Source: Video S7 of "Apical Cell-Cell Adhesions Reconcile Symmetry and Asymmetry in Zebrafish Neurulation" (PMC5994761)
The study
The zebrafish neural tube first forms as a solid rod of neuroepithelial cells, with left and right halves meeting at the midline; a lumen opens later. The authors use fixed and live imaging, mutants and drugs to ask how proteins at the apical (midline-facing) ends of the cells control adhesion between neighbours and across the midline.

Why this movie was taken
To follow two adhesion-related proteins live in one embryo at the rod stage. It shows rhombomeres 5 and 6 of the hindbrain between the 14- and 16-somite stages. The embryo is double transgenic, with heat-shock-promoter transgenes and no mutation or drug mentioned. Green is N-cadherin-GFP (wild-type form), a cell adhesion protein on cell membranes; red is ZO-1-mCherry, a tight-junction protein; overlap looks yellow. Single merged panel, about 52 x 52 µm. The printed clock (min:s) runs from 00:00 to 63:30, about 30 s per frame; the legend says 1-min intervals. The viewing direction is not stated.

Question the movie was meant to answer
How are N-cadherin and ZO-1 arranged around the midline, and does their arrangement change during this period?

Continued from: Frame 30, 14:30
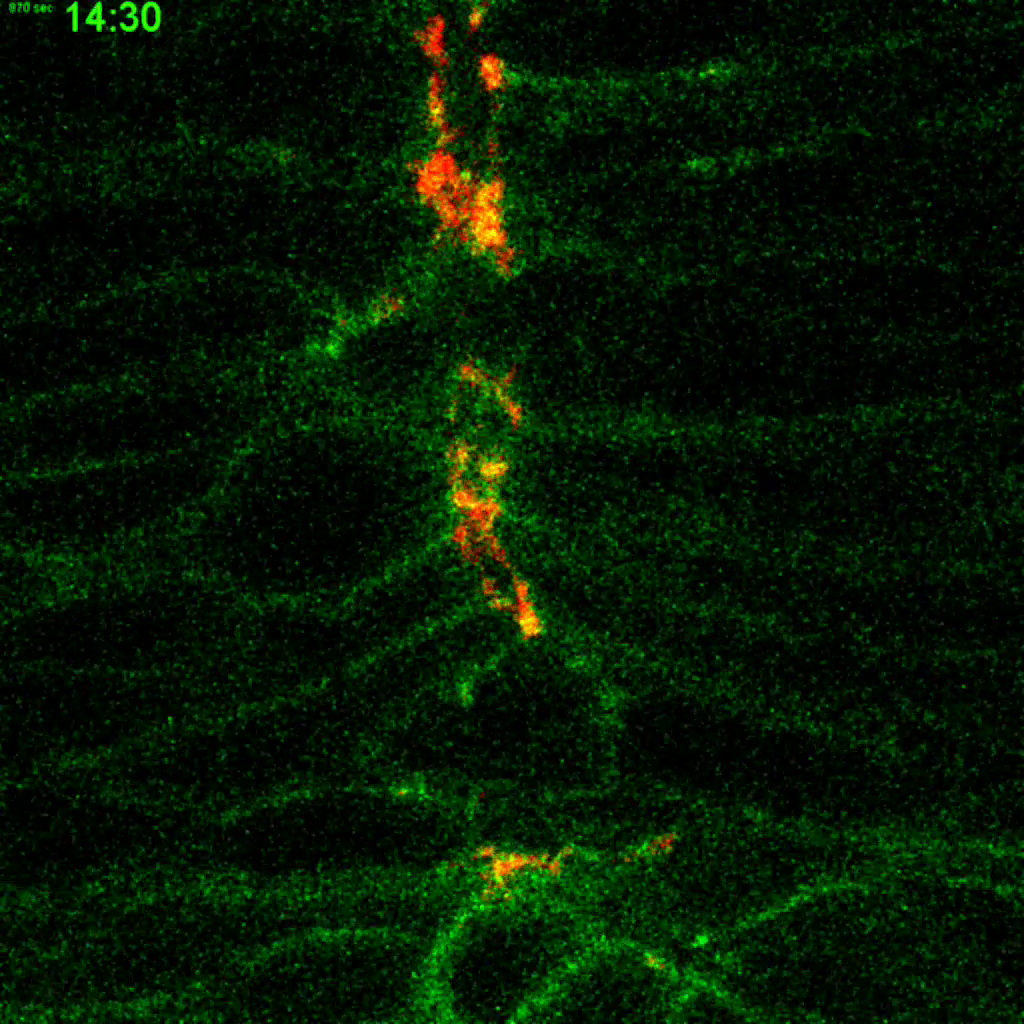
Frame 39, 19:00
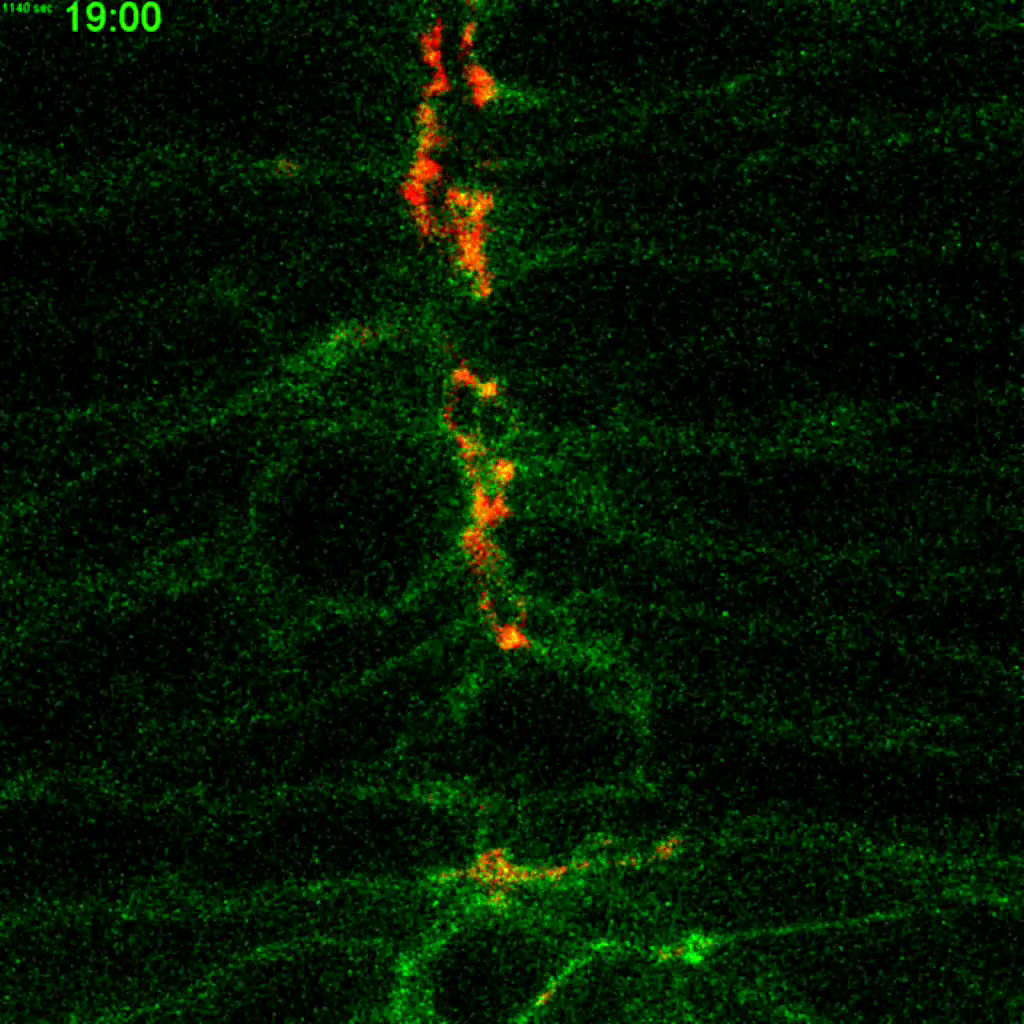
The apical junctions are joining up along the midline, probably as rings from both sides become more complete. The middle cluster's upper loop persists throughout, so it is not flicker, but its makeup shifts: by 19:00 ZO-1 lines its top and opposite side, linking it to the cluster below, while the formerly ZO-1-rich side keeps mainly faint N-cadherin. The gap to the upper cluster narrows from about 5 to 3–4 µm. That cluster opens into two strands joined by a thin bridge, possibly apical borders of opposing cells, though tilt could separate them too.

Beside the middle cluster, a tapered cell rounds to about 11 µm by 17:30, probably entering mitosis, with its inner edge against an intact seam. Beneath the cluster's tip, a rounded outline re-forms from 16:00, so the re-elongation suggested there is now doubtful; it may be another cell.

The lower strand's outer arm reconnects as a beaded line, so its detachment was not lasting. At the far end, N-cadherin concentrates with little ZO-1 at a vertex near where the two far-end daughters met, possibly a lasting attachment between them.

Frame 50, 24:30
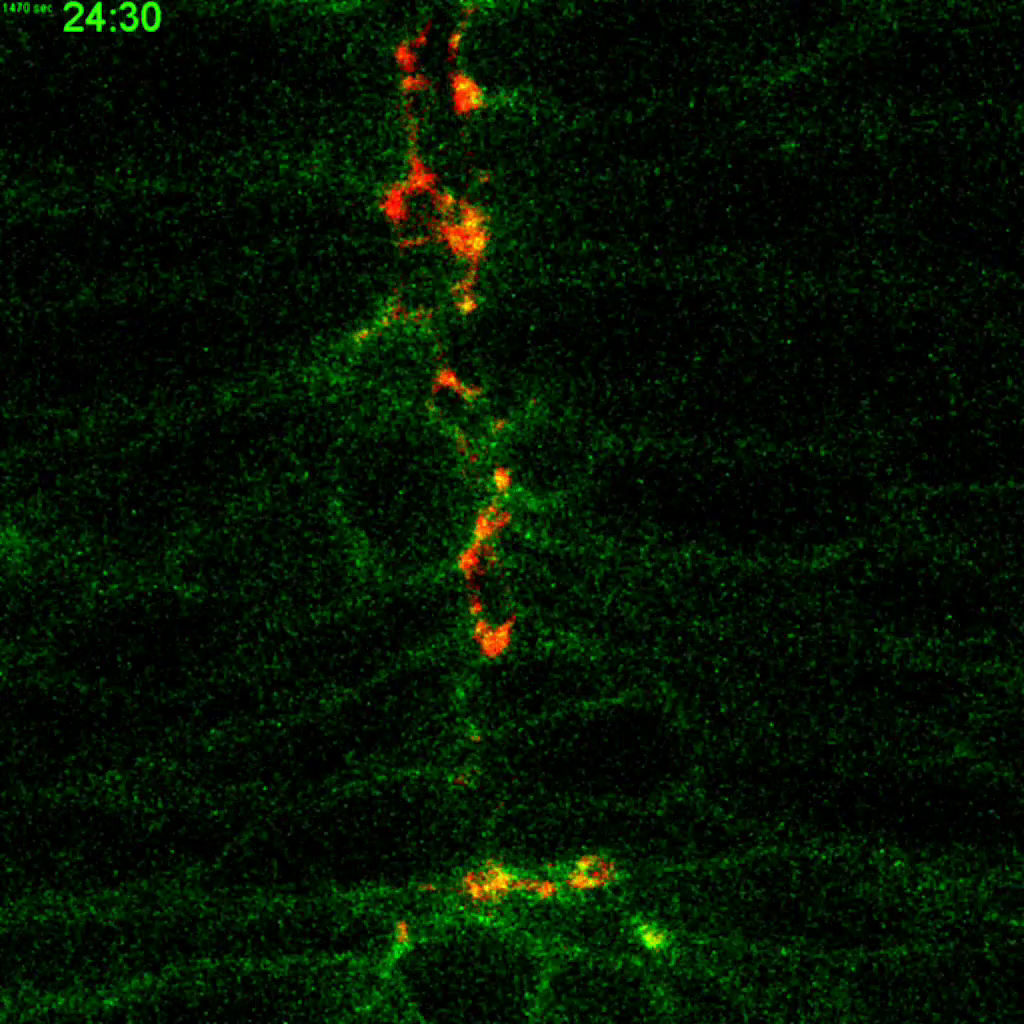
The seam is filling a gap as rounded cells change shape around it. From about 21:00, where the rounded outline beneath the middle cluster fades, a faint N-cadherin line draws together from the cluster's tip toward the lower strand. ZO-1 specks are on it from the start: one marks a point where a lateral membrane meets the line from 21:00 onward, and a second joins it by 24:30. This is probably a young apical interface carrying sparse scaffold at membrane corners, rather than adhesion with no scaffold at all.

The rounded cell beside the middle cluster stretches away from the midline from about 10.5 to 12 µm by 22:00, then loses its outline. A faint border about 6 µm from the seam at 24:30 could mark cytokinesis, but re-elongation also fits. Next to it, the upper loop opens only at the end, as its side thins to specks.

ZO-1 along the shoulder contact spreads toward the midline. The lower strand shortens from about 11 to 7.5 µm as its outer end thickens into a small loop, and the N-cadherin-rich vertex moves inward too. Unlike the earlier fragmentation, this favours contraction, although tilt remains possible.

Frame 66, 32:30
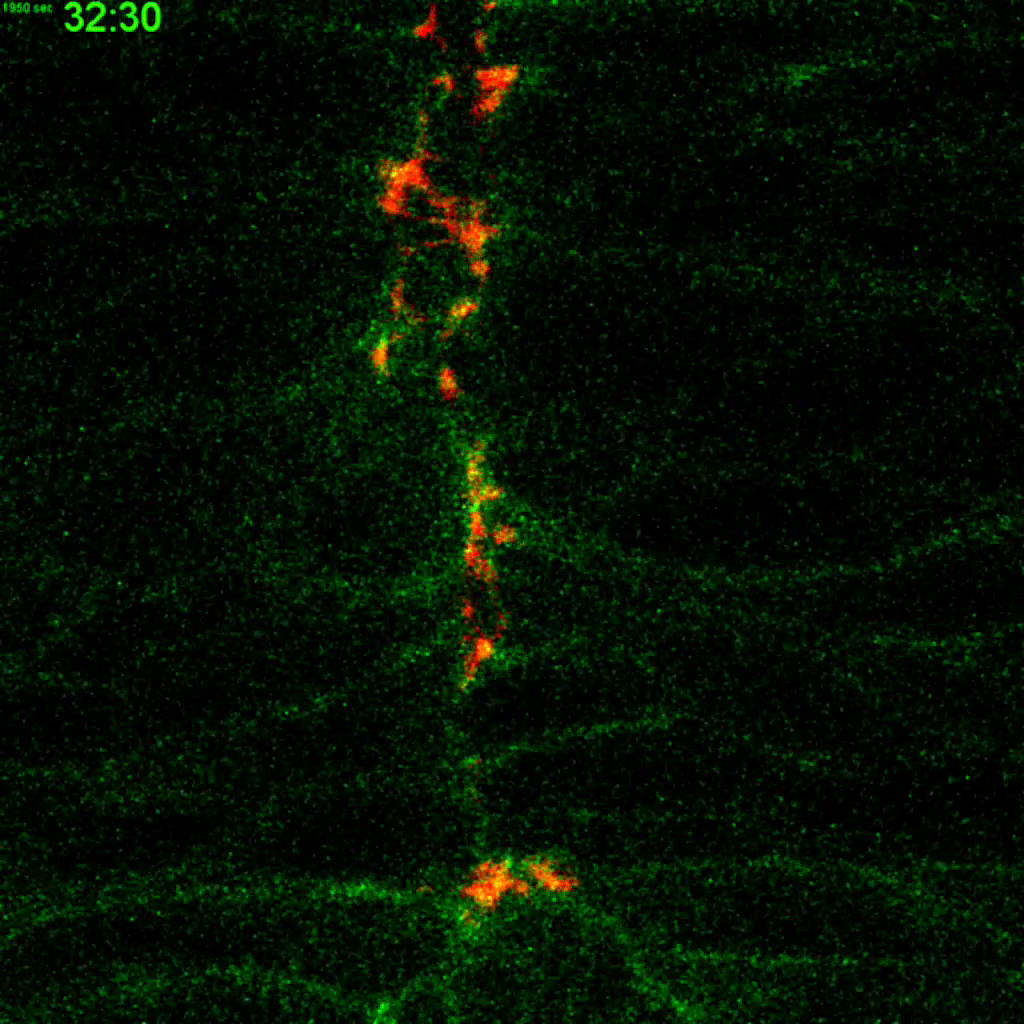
The seam is becoming more continuous, and the far strand is probably contracting. That strand shortens steadily from about 7.7 to 5.8 µm: its midline end stays in place while its outer end moves inward and the joining thread thickens. Actomyosin pulling junctions together at the midline would fit, though gradual tilt remains possible.

The faint border beside the middle cluster was the outer edge of a round cell, clearly about 8 µm across at 26:00–27:00, so re-elongation was not complete. It may be a daughter of the earlier 12 µm cell. As its outline fades from 28:30, N-cadherin and ZO-1 fill the seam along its inner end, consistent with rebuilding an apical contact after division.

The shoulder contact's ZO-1 patch first lies about 6 µm off the seam, then moves in to about 3.5 µm after 28:30. Strands there and below the upper cluster now outline a broken loop about 4 µm wide, probably an apical ring.

The young interface keeps N-cadherin but gains little ZO-1, so scaffold recruitment there remains slow.

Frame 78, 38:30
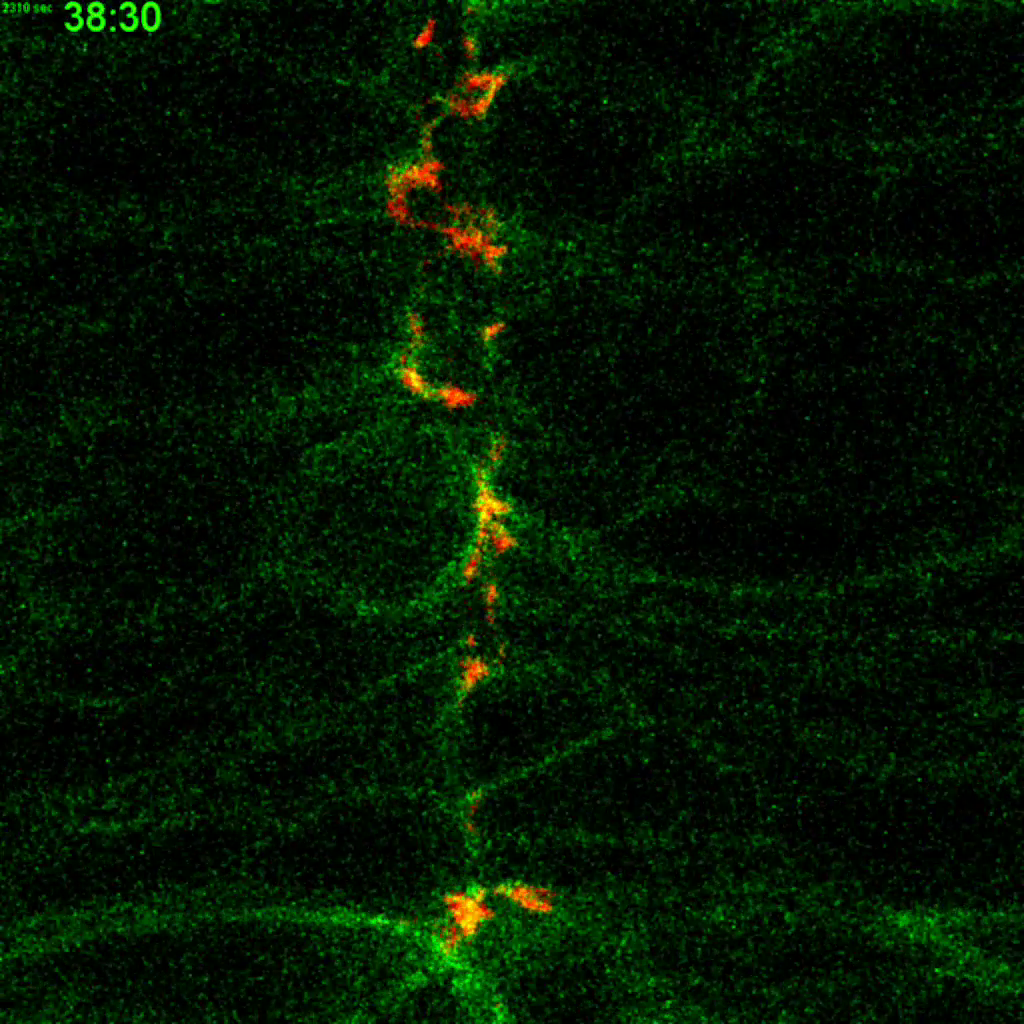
The seam is still assembling, and the young interface gathers more scaffold. The ZO-1 specks already on it give way from 34:30 to a strand that reaches nearly 2 µm by 38:00, with N-cadherin, where a lateral membrane meets the line. Since sparse ZO-1 was there as the N-cadherin line formed, this looks like growth of an existing junction rather than a first arrival, unless the strand tilted into view.

N-cadherin brightens about 1.4–1.5-fold everywhere in the single step to 38:00, in lateral membranes as much as at the seam; that must be an imaging setting rather than a cell response, so brightness before and after cannot be compared.

The shoulder patch moves about 1.5 µm farther inward and, from about 36:30, joins its neighbour across the floor of the broken loop. This supports a forming apical ring, although its sides remain patchy. The uppermost clump also opens into a small loop.

Beside the middle cluster, a cell rounds from 34:30 to about 9–10 µm across, probably for mitosis. N-cadherin stays concentrated along its inner edge, while farther along the cluster ZO-1 thins into beads. The far strand stays near 5.5–6 µm, so its shortening has nearly stopped.

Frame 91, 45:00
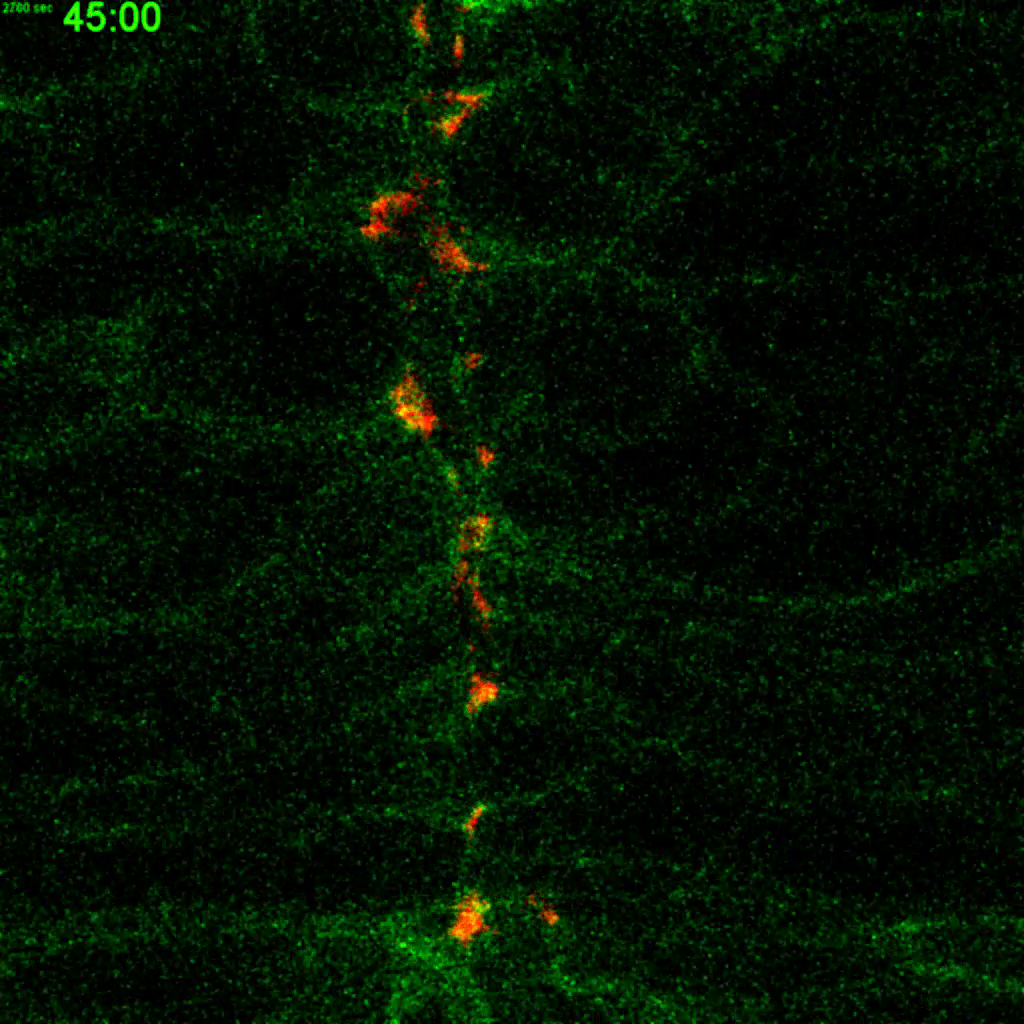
Part of the seam begins to resolve into two parallel rows. In the middle cluster, ZO-1 and N-cadherin, nearly one band at 42:00, form two lines about 0.8 µm apart by 45:00. In other work on the zebrafish neural rod, apical rings are built independently on the left and right of the midline and are offset (PMC7774892), so the rows are probably left and right apical borders, though two sides of one tilted ring would look alike.

The rounded cell beside the cluster loses its outline by 42:00, probably re-elongating after mitosis, though no division is visible. As it fades, an N-cadherin line with sparse ZO-1 appears from the strand above it to the cluster. That strand straightens, then compacts from about 5 to 3–3.5 µm, consistent with contraction or tilt. Across the midline, another cell rounds to about 11 µm by 44:00, possibly entering mitosis, with only junction specks along its inner end.

The apical loop above stays incomplete: its floor breaks by 45:00, while ZO-1 briefly bridges its opposite side at 44:00. Its earlier closure was therefore not stable.

The young interface keeps a roughly 1.5 µm strand containing both proteins, strengthening the case for scaffold recruitment. The far strand's outer arm dwindles to a speck without moving inward, favouring disassembly or focus loss over contraction.

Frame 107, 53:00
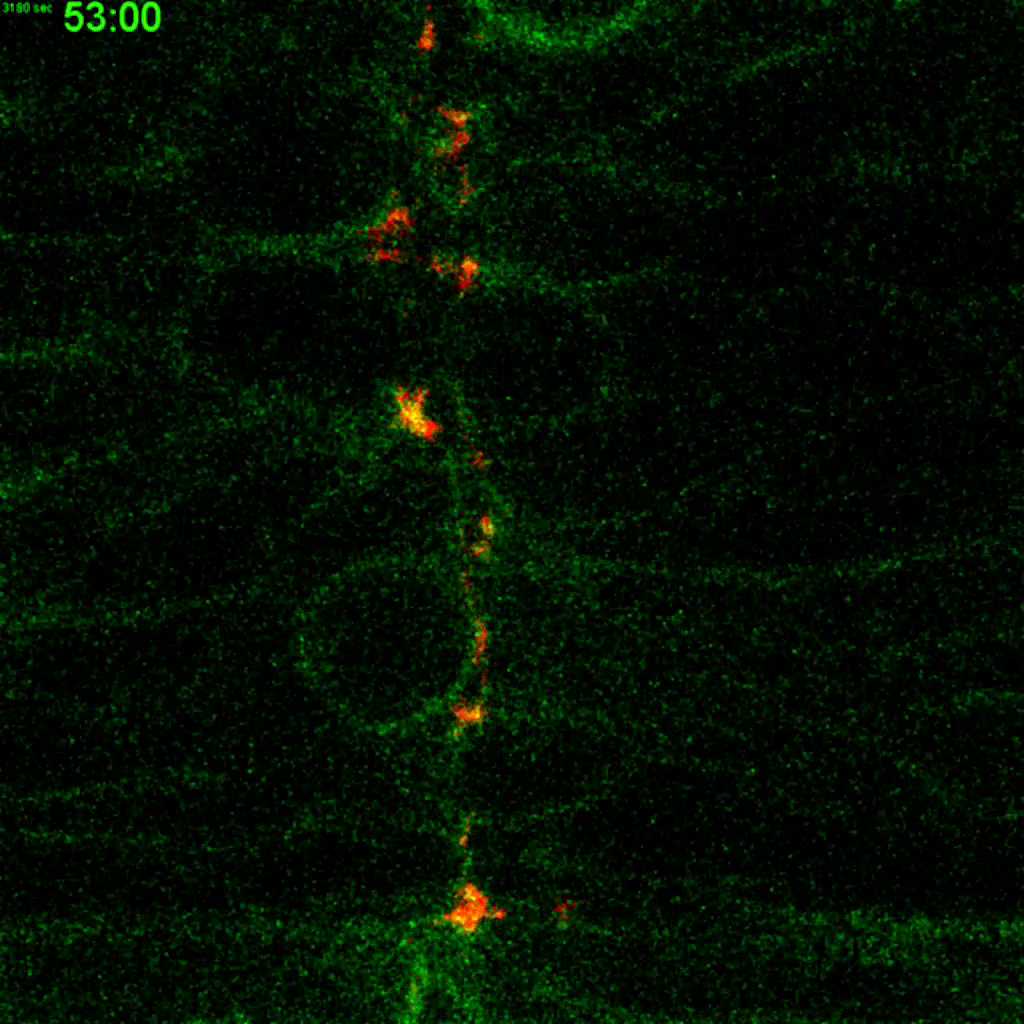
The middle of the seam is separating into two rows while cells keep rounding against it. ZO-1 and N-cadherin both run in parallel lines there, about 1 µm apart at 48:00 and 1.4 µm at 50:00, with signal dipping between them. Left and right apical borders drawing apart would fit, but so would a ring tilting into view; no cavity can be made out.

Two rounded profiles face each other across the seam by 50:30, about 10 µm and 7 µm wide. They could be mirror-image sisters, or separate cells, since no division is visible. Their shared inner ends keep faint N-cadherin but lose the ZO-1 speck there. The smaller one is less than the 11–12 µm cell on that side at 45:00, fitting division or a different depth.

Above them, the diagonal ZO-1 strands turn parallel to the midline and extend toward each other. The loop's outer arc dims and fragments while specks partly re-bridge its floor, so it is still being remodelled.

Another cell rounds beside the middle cluster from 51:30, reaching about 9 µm by 53:00, probably for mitosis; its inner edge lies along an unbroken N-cadherin line dotted with ZO-1. The young interface keeps its ZO-1 strand, about 1–1.5 µm long, which draws nearer the far clump, from about 3 to 2 µm away: a persistent junction rather than a passing one.

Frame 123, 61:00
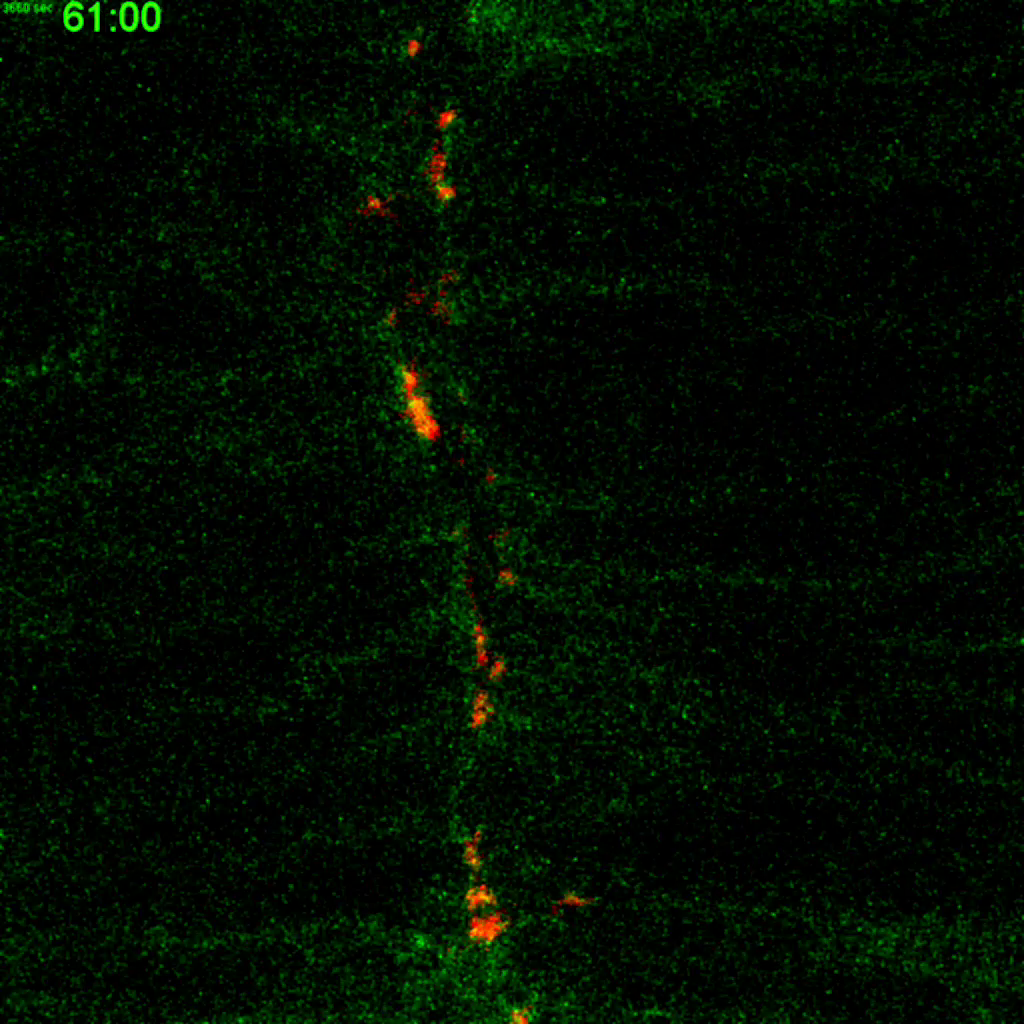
Junctions are joining end to end along the midline, even as the seam as a whole carries less ZO-1 in this plane. Where the two rounded cells had faced each other, the compact clump rich in both proteins grows from about 3 to 4 µm because a speck brightens at its end from 57:00 and fuses with it by 59:30. ZO-1 specks from the floor of the broken loop also shift toward it, narrowing the gap to about 2.5 µm. The adjacent rounded cell loses its outline by 57:00, so its inner end may be narrowing as it re-elongates, drawing its corner junctions closer. The loop itself opens further as its outer patch shrinks.

The young interface's ZO-1 strand persists and closes on the far clump, from about 2 µm away to nearly touching by 59:00, so this stretch is being stitched into one line. In the middle cluster, by contrast, the two rows stay separate, about 1.5 µm apart. The cell beside it tapers by 55:30 and then fades, also fitting re-elongation.

The far outer speck brightens to about 2 µm and then weakens, so it flickers in and out of view. ZO-1 foci cover less area though the remaining ones stay bright, so uniform bleaching is not enough; disassembly or drift in depth could explain it. N-cadherin's widespread dimming cannot be read as lost adhesion.

